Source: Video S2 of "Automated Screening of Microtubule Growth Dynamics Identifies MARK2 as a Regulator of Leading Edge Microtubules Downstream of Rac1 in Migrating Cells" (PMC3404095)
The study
In human U2-OS osteosarcoma cells, the authors deplete microtubule-binding and regulatory proteins by RNAi, with or without constitutively active Rac1 (CA-Rac1, a small GTPase mutant), and use automated tracking to measure the speed, lifetime and direction of microtubule growth. MARK2 is a microtubule-affinity-regulating kinase.

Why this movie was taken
It compares MARK2-depleted cells under three conditions. Left: MARK2 shRNA alone. Middle: CA-Rac1 plus MARK2 shRNA. Right: CA-Rac1 plus MARK2 shRNA plus shRNA-resistant GFP-MARK2 (labelled WT MARK2). No untreated control or CA-Rac1-only cell is shown. All cells express mKO-EB3 (shown in grey), which binds microtubule plus ends only while they grow, so each moving comet marks a growing end. Spinning disk confocal, 60x objective, one image every 3 s for 3 min; the printed clock (min:sec) runs from 00:00 to 03:00. Scale bar 10 µm.

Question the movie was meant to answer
Do microtubule growth, its direction relative to the cell edge, and its distribution in the cell differ between these three conditions, and if so how?

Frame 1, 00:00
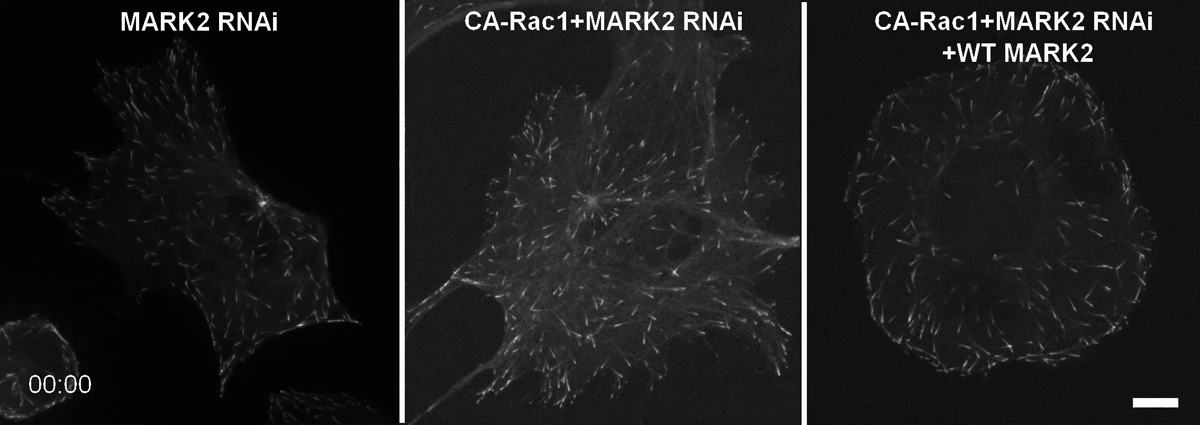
Each cell is running a microtubule array in which minus ends are often anchored at the centrosome while plus ends alternate between growth and shrinkage, exploring the cytoplasm. EB3 recognises the freshly added tubulin at a growing end and leaves as that lattice ages, so each mKO-EB3 comet reports one growing microtubule. In other work, active Rac1 drives actin-based lamellipodia and favours sustained microtubule growth toward the leading edge, while MARK2 phosphorylates microtubule-associated proteins and loosens their hold on the lattice. The experiment asks whether Rac1's effect on microtubules needs MARK2.

All three cells are already polymerising many microtubules, so MARK2 loss does not abolish growth. The MARK2-depleted cell is angular, with concave edges between pointed corners and comets spreading from a bright, off-centre focus, probably the centrosome. With CA-Rac1 added, comets radiate from a clear aster beside the nucleus and fill the cell body out to an irregular margin; faint lattice labelling suggests higher mKO-EB3 expression, which could itself affect growth. The cell with MARK2 restored is discoid, as expected if Rac1 drives spreading all round; its growing ends are concentrated toward the periphery, some lying nearly parallel to the edge, and sparse centrally. Speed, lifetime and direction await later frames.

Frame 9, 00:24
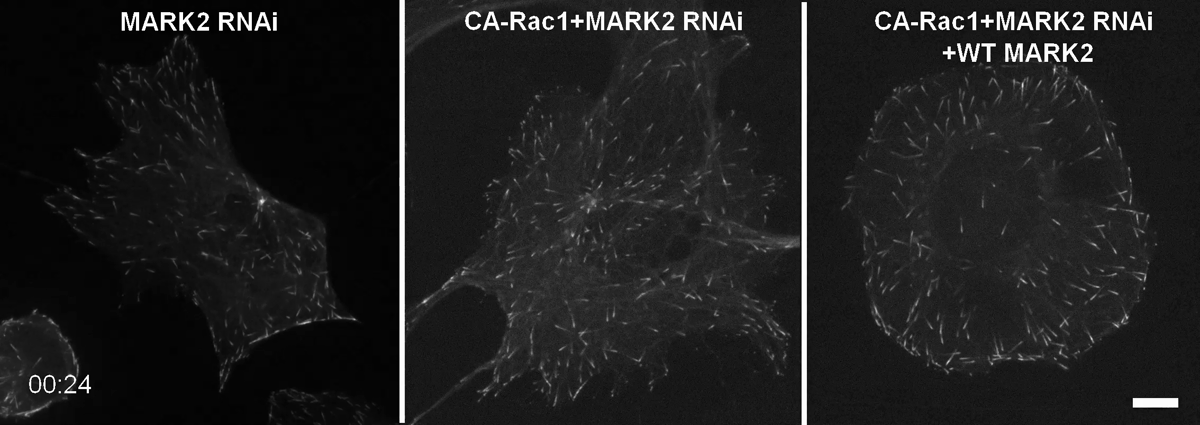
Microtubule ends turn over within seconds while the cells hold their shape, so the whole array is remodelling inside nearly static outlines. In the cell with MARK2 restored, three sparse comets can be followed across the nuclear region for the full 24 s. Each advances roughly 8–9.5 µm, 0.33–0.40 µm/s, so these microtubules add tubulin steadily without a detectable catastrophe. Below the nucleus, comets mostly point outward, and a small cluster appears beside it, probably new or rescued ends. At the margin, comets keep lying nearly parallel to the edge, which fits microtubules bending along the cortex and continuing to grow, although some may have arrived there already tangential.

Both MARK2-depleted cells also keep producing comets around a persistent bright focus, so centrosomal nucleation probably continues with or without CA-Rac1. In the cell with MARK2 shRNA alone, growing ends still gather along the concave lower edge and at its corners, so tangential growth is not exclusive to the rescued cell. Growth pace already differs: median comet speed is about 0.34 µm/s with MARK2 shRNA alone, 0.24 µm/s with CA-Rac1 added and 0.31 µm/s with MARK2 restored. With one cell each, this ranks the cells, not the treatments.

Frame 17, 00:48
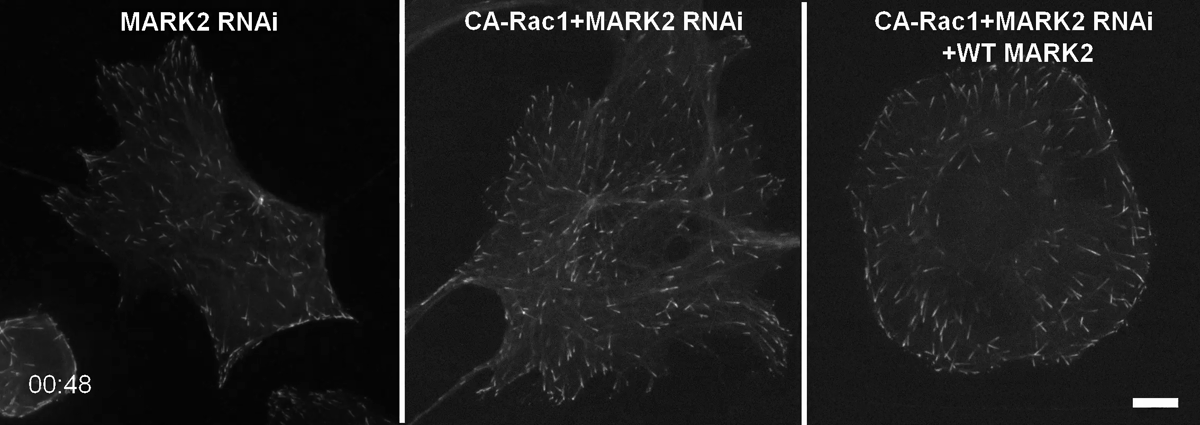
The cell with CA-Rac1 but no MARK2 keeps launching microtubules from its centrosomal aster: comets leave the focus in all directions throughout these 24 s. Many follow shared paths. Successive comets run along the same line above the nucleus and down its near flank, so new microtubules are probably growing along existing bundles. Below the nucleus, comets cross at mixed angles, which suggests some begin on older or non-centrosomal microtubules. Outward alignment recovers near the lower margin.

The MARK2 shRNA cell also retains its focus, and growth in its upper lobe runs mainly along the lobe's axis. In the MARK2-restored cell, growing ends stay scarce over the nucleus and abundant in a peripheral band, with no obvious aster. The band persists while its comets turn over, so growth must be replenished there by arrivals or rescues. MARK2 may promote this bias, but a centrosome outside the focal plane could also hide central growth.

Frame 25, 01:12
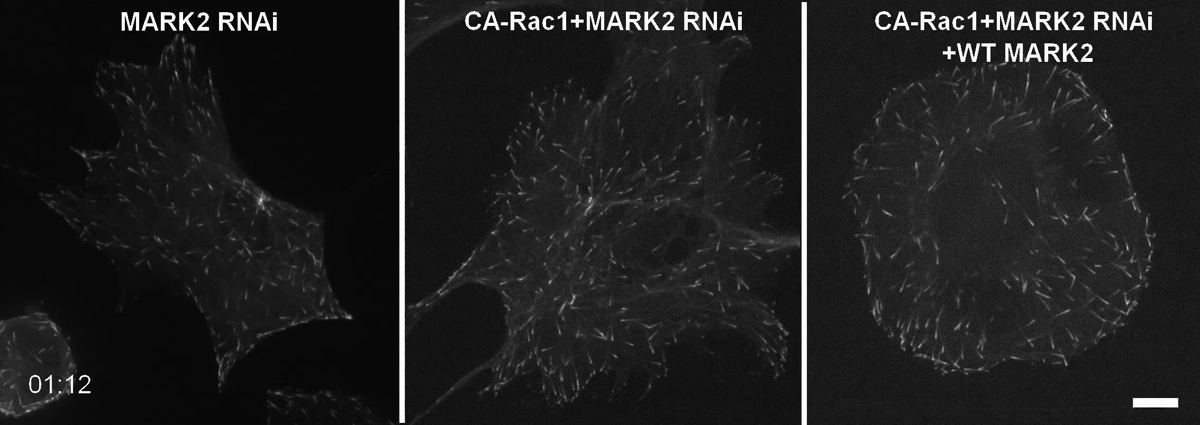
In the cell with MARK2 restored, several microtubules now grow across the nucleus in a staggered file. At least three comets follow nearly the same oblique path toward the nucleus's lower flank, the leading one at roughly 0.3 µm/s, matching the earlier estimate. Their shared route and direction suggest a common source near the upper nuclear rim or growth along an existing bundle, probably both. At the lower nuclear rim, a fan of comets emerges pointing outward, so microtubules starting or rescued deep in the cell help feed the peripheral band. The scarcity of central growth noted earlier is therefore partial and fluctuates, and it cannot be read as loss of central nucleation.

Both MARK2-depleted cells retain their bright focus and send comets outward, with interior comets still crossing at mixed angles. Guided growth along shared paths thus occurs with and without MARK2. All three outlines hold, so any difference lies in how growth is arranged, and frame-to-frame brightness flicker makes comet counts unreliable.

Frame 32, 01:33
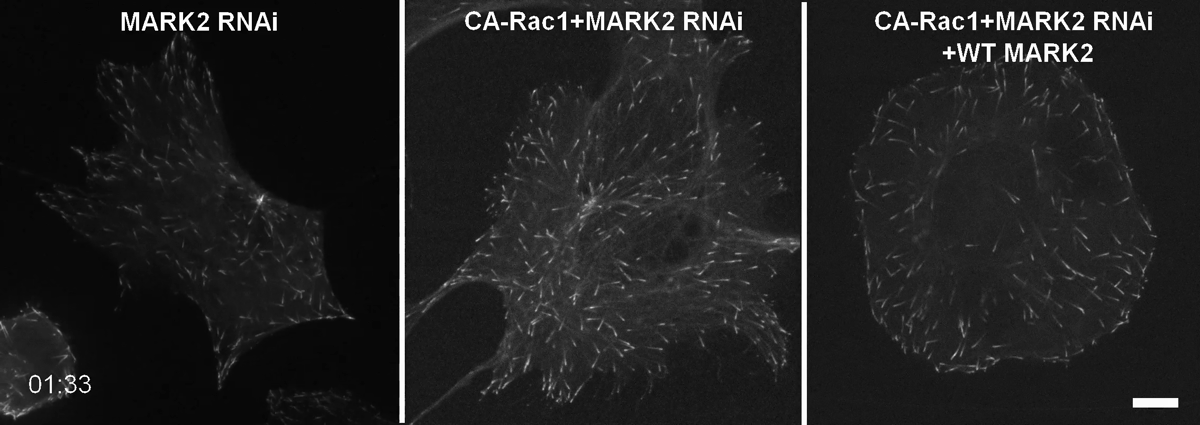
The CA-Rac1 cell lacking MARK2 gathers growing ends at a second place in its interior, below and to the side of the nucleus, besides its centrosome. A tight cluster of comets there loosens over about 10 s, then a smaller group reappears at nearly the same place by 01:30. Most of the cluster arrives by growth: of seven ends followed through it, five enter from the centrosome's side along the nuclear flank, and two first appear within it. Converging microtubule tracks therefore explain it better than a separate nucleation site, although the two new ends could be local rescues or non-centrosomal starts. The centrosomal aster keeps emitting comets, which radiate in a regular fan on its far side from the nucleus.

In the MARK2-restored cell, the file crossing the nucleus thins to two ends growing side by side, while outward growth from the lower nuclear rim continues. The MARK2 shRNA cell keeps its single focus. Comets look denser in the CA-Rac1 cell without MARK2, but brightness and possible focus shifts prevent reading this as increased nucleation.

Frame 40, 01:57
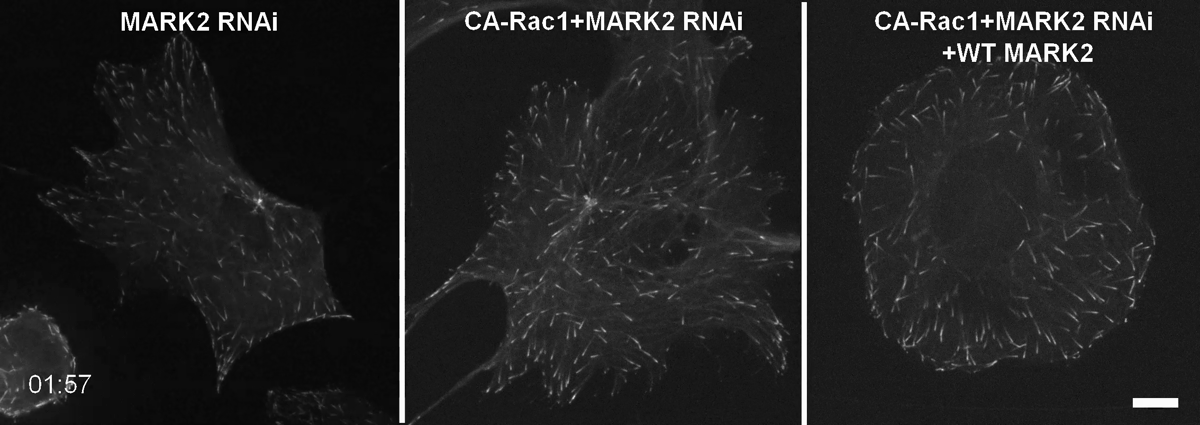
The CA-Rac1 cell without MARK2 funnels microtubules out of its centrosome along the near flank of the nucleus. By 01:42 comets line this route closely, advance away from the aster, and have fanned apart by 01:57. Their shared path supports growth along a bundle that splays farther out. The crowding is not a clear pulse of nucleation: roughly ten comets occupy this flank, about as many as during the earlier crowded stream, and ends leave the aster at a similar rate. The interior concentration farther along empties by 01:57 as its ends grow on toward the lower margin, leaving no stable focus, as expected where tracks converge.

In the MARK2-restored cell, growth from the lower nuclear rim continues as a well-aligned outward fan. The nuclear region stays nearly empty apart from two ends growing side by side toward the lower flank at 0.31–0.36 µm/s. Some comets still run along the margin, so radial and tangential growth coexist. The MARK2 shRNA cell keeps its focus and its edge-parallel growth along the concave side. Outlines barely change, leaving the pace and guidance of growth, rather than its presence, as the contrast.

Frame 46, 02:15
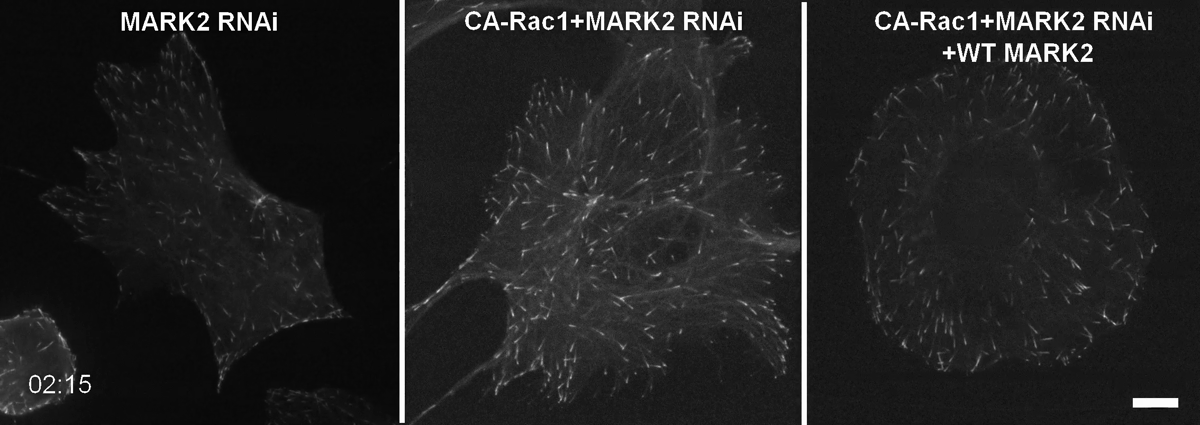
In the MARK2-restored cell, microtubules grow both ways along shared routes at the lower nuclear flank. One end reaches the flank from across the nucleus at about 01:57 and continues downward. A second follows the same oblique path 12 s later, arrives by 02:12 and then grows on outward. Meanwhile a third climbs the nuclear rim in the opposite direction at about 0.3 µm/s and meets the second there. The repeated path, with a faint EB3-labelled line left along it, is best explained by growth along existing microtubules. The opposing end shows that growth along the rim is not all of one polarity. The outward fan below the nucleus also persists while its individual comets are replaced, and by 02:15 several advance side by side toward the margin, so aligned growth there is continually renewed.

In the CA-Rac1 cell without MARK2, the stream beside the nucleus is less tightly packed, though about as many ends still occupy that flank and the aster keeps emitting. Several growing ends now lie over its nucleus, while the rescued cell's nuclear region stays largely empty, although focal height could contribute. The MARK2 shRNA cell keeps its focus and edge-parallel growth. Dimmer comets at 02:15 fall within the flicker and do not show slower polymerisation.

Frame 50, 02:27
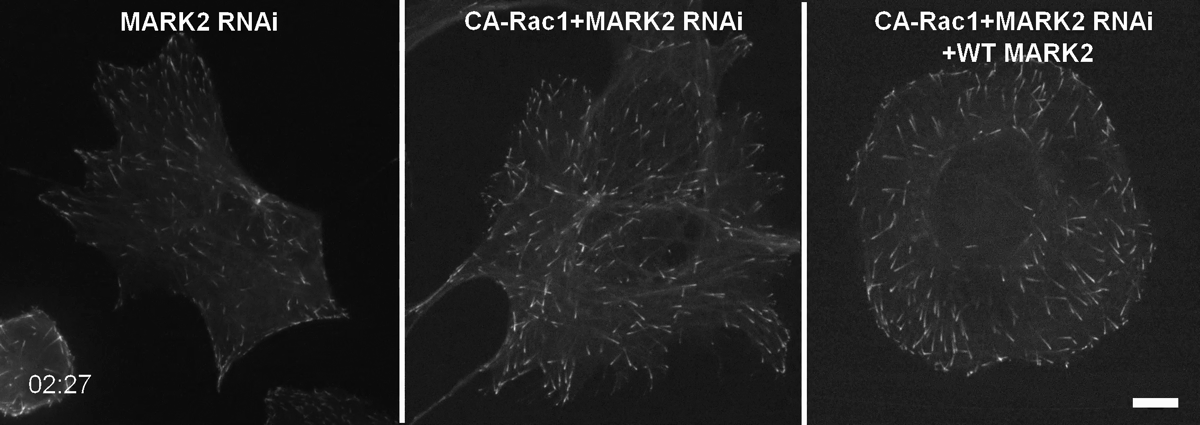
Individual microtubules in the CA-Rac1 cell without MARK2 grow steadily for the full 12 s. One extends down and away from the aster by roughly 4 µm, about 0.3 µm/s, and two others move toward the far margin along a faint bundle below the nucleus at perhaps 0.2–0.3 µm/s. Over all its comets the median is about 0.25 µm/s, against 0.30 µm/s in the MARK2-restored cell, so growth here is modestly slower but not grossly impaired. Beside the near nuclear flank, comets point at mixed angles even as the aster keeps emitting radially, so disorder probably arises after ends leave the centrosome or from non-centrosomal growth. An end over the nucleus advances more slowly in projection, perhaps because it is climbing over the curved nuclear surface.

In the MARK2-restored cell, an end heading inward at the nuclear flank pauses. It advances only about 0.3 µm from 02:15 to 02:24 while its comet shrinks to a spot, as expected because EB signal falls with assembly rate [PMC6398475], and it starts to grow again by 02:27. This cell still renews outward growth below its nucleus, whose area remains nearly empty of comets. The MARK2 shRNA cell keeps its focus and outline, with no clear change in growth pattern.

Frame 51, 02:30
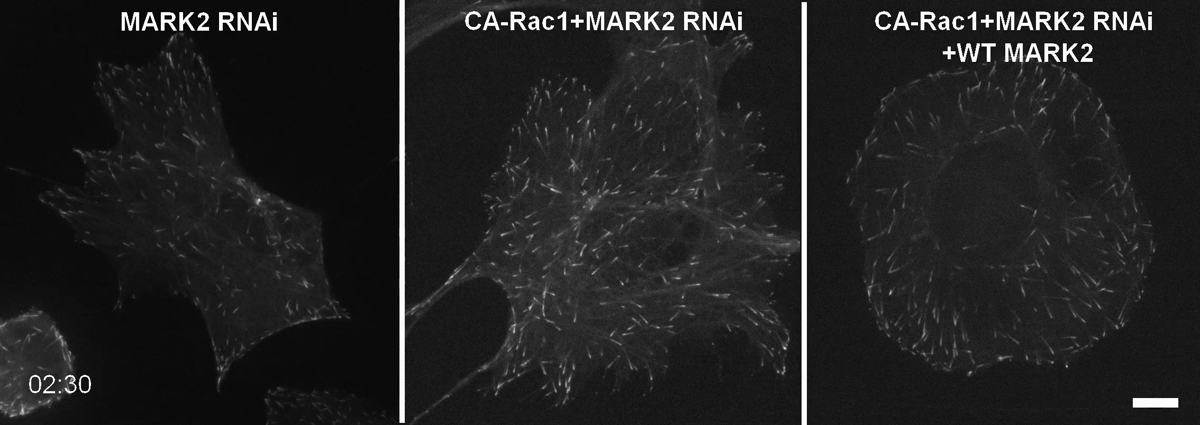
Growing microtubules in the MARK2-restored cell each add roughly 1 µm in this single 3 s interval, and most keep heading outward. In the fan below and beside the nucleus, matched comets advance about 0.9–1.3 µm, or 0.3–0.4 µm/s. This fits the earlier estimates, given the position error over one step.

Growth around the nucleus is less uniform. One end follows the curved upper rim, while two head inward over the nuclear region. One of these is the end that had paused at the nuclear flank: it now adds about 1.1 µm in 3 s, so the pause ended in renewed growth rather than catastrophe. The other takes a shorter step, which may reflect slower growth or a path tilted over the nucleus. Near the lower flank, neighbouring ends grow inward, along the rim and outward. MARK2 restoration therefore does not orient every end: outward alignment dominates only farther from the nucleus, perhaps because the nucleus and existing bundles steer microtubules first.

Both MARK2-depleted cells keep their focus, outline and growth pattern, with no change beyond ordinary comet displacement.

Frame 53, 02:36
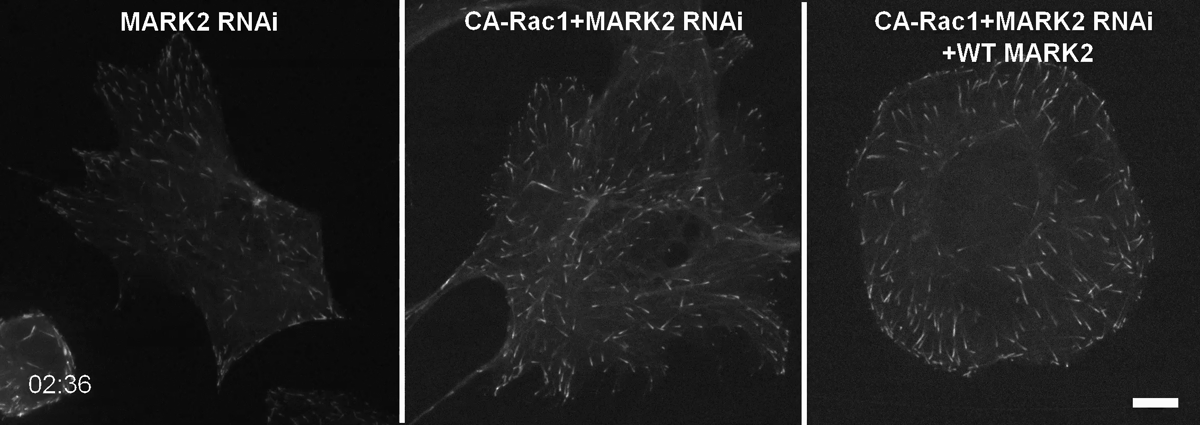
Microtubules around the nucleus of the MARK2-restored cell keep growing at nearly their usual pace, even where they point inward. One end heading inward over the nucleus advances about 1.6 µm in 6 s, or 0.27 µm/s, close to the 0.3 µm/s of a matched comet in the outward fan below. A second, lower over the nucleus, covers only about 1 µm, though another comet close behind it makes its identity uncertain. Growth direction therefore does not by itself set polymerisation speed here, and a short step is more likely a pause or a path tilted over the nucleus.

Several ends lie in a staggered file along the upper nuclear rim, supporting guidance by a curved bundle.

In the CA-Rac1 cell without MARK2, a long streak persists on a track leading from the aster, probably ends following one another closely along a bundle. The MARK2 shRNA cell keeps its focus and edge-parallel growth, without clear change.

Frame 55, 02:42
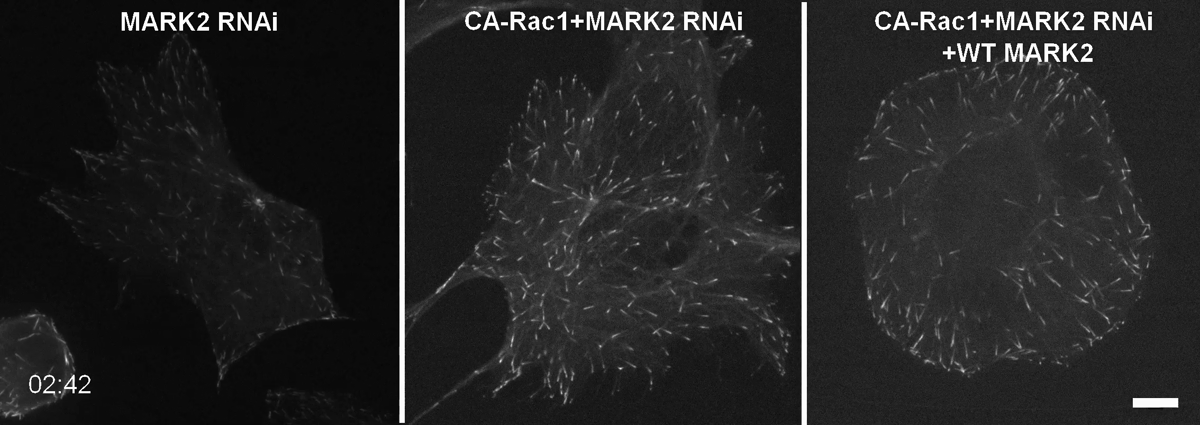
Microtubules in the CA-Rac1 cell without MARK2 grow in opposing directions close to one another, even though those leaving the centrosome stay radial. Below the nucleus, one comet moves about 1.4 µm toward the centrosome's side of the cell over 6 s, while ends nearby advance the other way at roughly 0.3–0.4 µm/s. Another crosses the nuclear area at about 0.2 µm/s in projection. The disorder therefore lies in the direction of interior growth rather than in failure to polymerise. Where growing ends pass the near nuclear flank, several now look curved and point different ways, so microtubules probably bend there, in addition to any non-centrosomal growth.

The long streak beyond the aster shortens to one bright outward-moving head, which supports closely spaced ends on a shared track. The whole cell brightens at 02:42, lattice included, so its fuller aster does not show a nucleation burst.

The MARK2-restored cell keeps its outward fan with a few inward ends beside the nucleus. The MARK2 shRNA cell shows no clear change.

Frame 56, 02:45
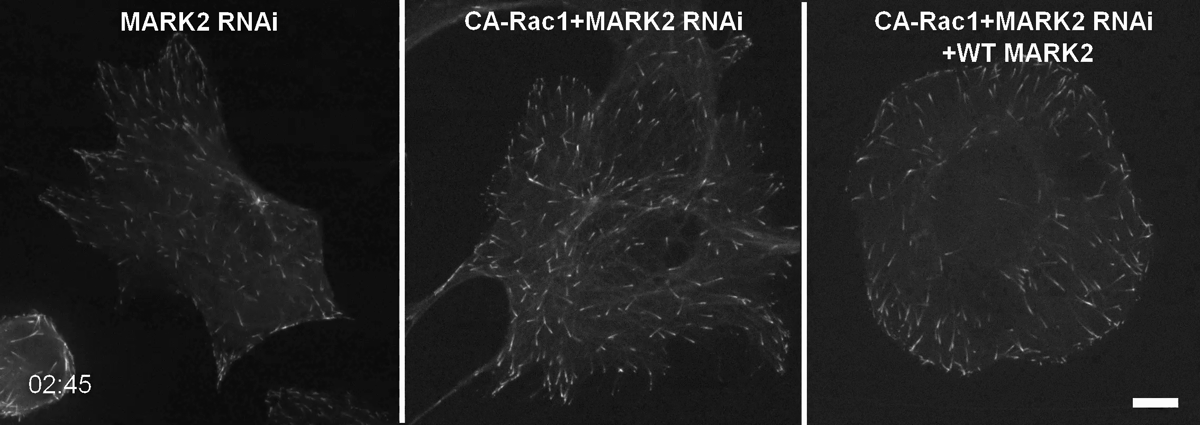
Microtubules in the MARK2 shRNA cell keep polymerising both away from and back toward the cell centre. One end on the line leaving the centrosome advances about 1.4 µm deeper into the cell body, and another near the concave lower edge covers roughly 1.5 µm, while an end between them moves only about 0.7 µm. These steps correspond to roughly 0.2–0.5 µm/s. Single steps carry large errors, but across many ends the median here, about 0.32 µm/s in this step, is no lower than in the two CA-Rac1 cells, so losing MARK2 without CA-Rac1 does not leave growth slow.

At the base of the upper lobe, a comet travels a little over 1 µm inward along the lobe's axis, toward the centrosome's side. Axial growth there therefore runs in both directions, perhaps from microtubules that curved back or began outside the centrosome. Along the lower margin, ends that met the edge at an angle now blend into an edge-parallel row, probably deflected along it.

The CA-Rac1 cell without MARK2 and the MARK2-restored cell keep their patterns; the former's dimming supports reading its 02:42 brightening as flicker.

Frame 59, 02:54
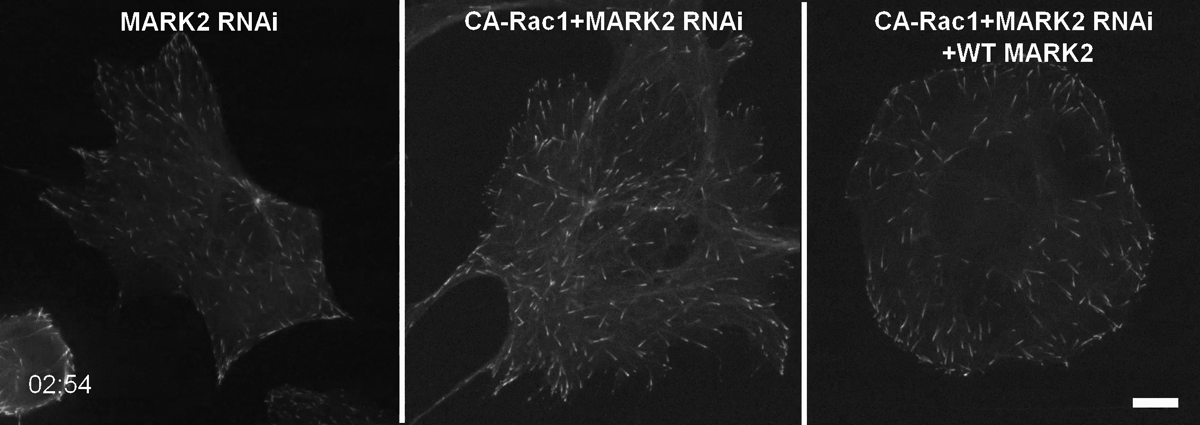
In the MARK2-restored cell, a microtubule keeps polymerising across the nuclear region without a visible pause. Its EB3 comet advances about 3 µm in 9 s, in nearly equal steps, or 0.3–0.4 µm/s. An end leaving the lower nuclear flank toward the margin covers a similar distance, so crossing the nucleus does not itself slow growth. Tilt over the nucleus is therefore a weaker general explanation for the short steps seen earlier; those ends may simply have paused or grown more slowly.

The crowded group at that flank loosens as its ends grow apart. Higher on the same side of the nucleus, neighbouring comets also diverge, some heading outward and one more slowly along the rim. Growth thus spreads from several sites around the nucleus, probably where microtubules leave shared bundles or begin away from the centrosome, and this helps supply the peripheral band.

Both MARK2-depleted cells keep their centrosomal focus and overall growth pattern, with no clear change.

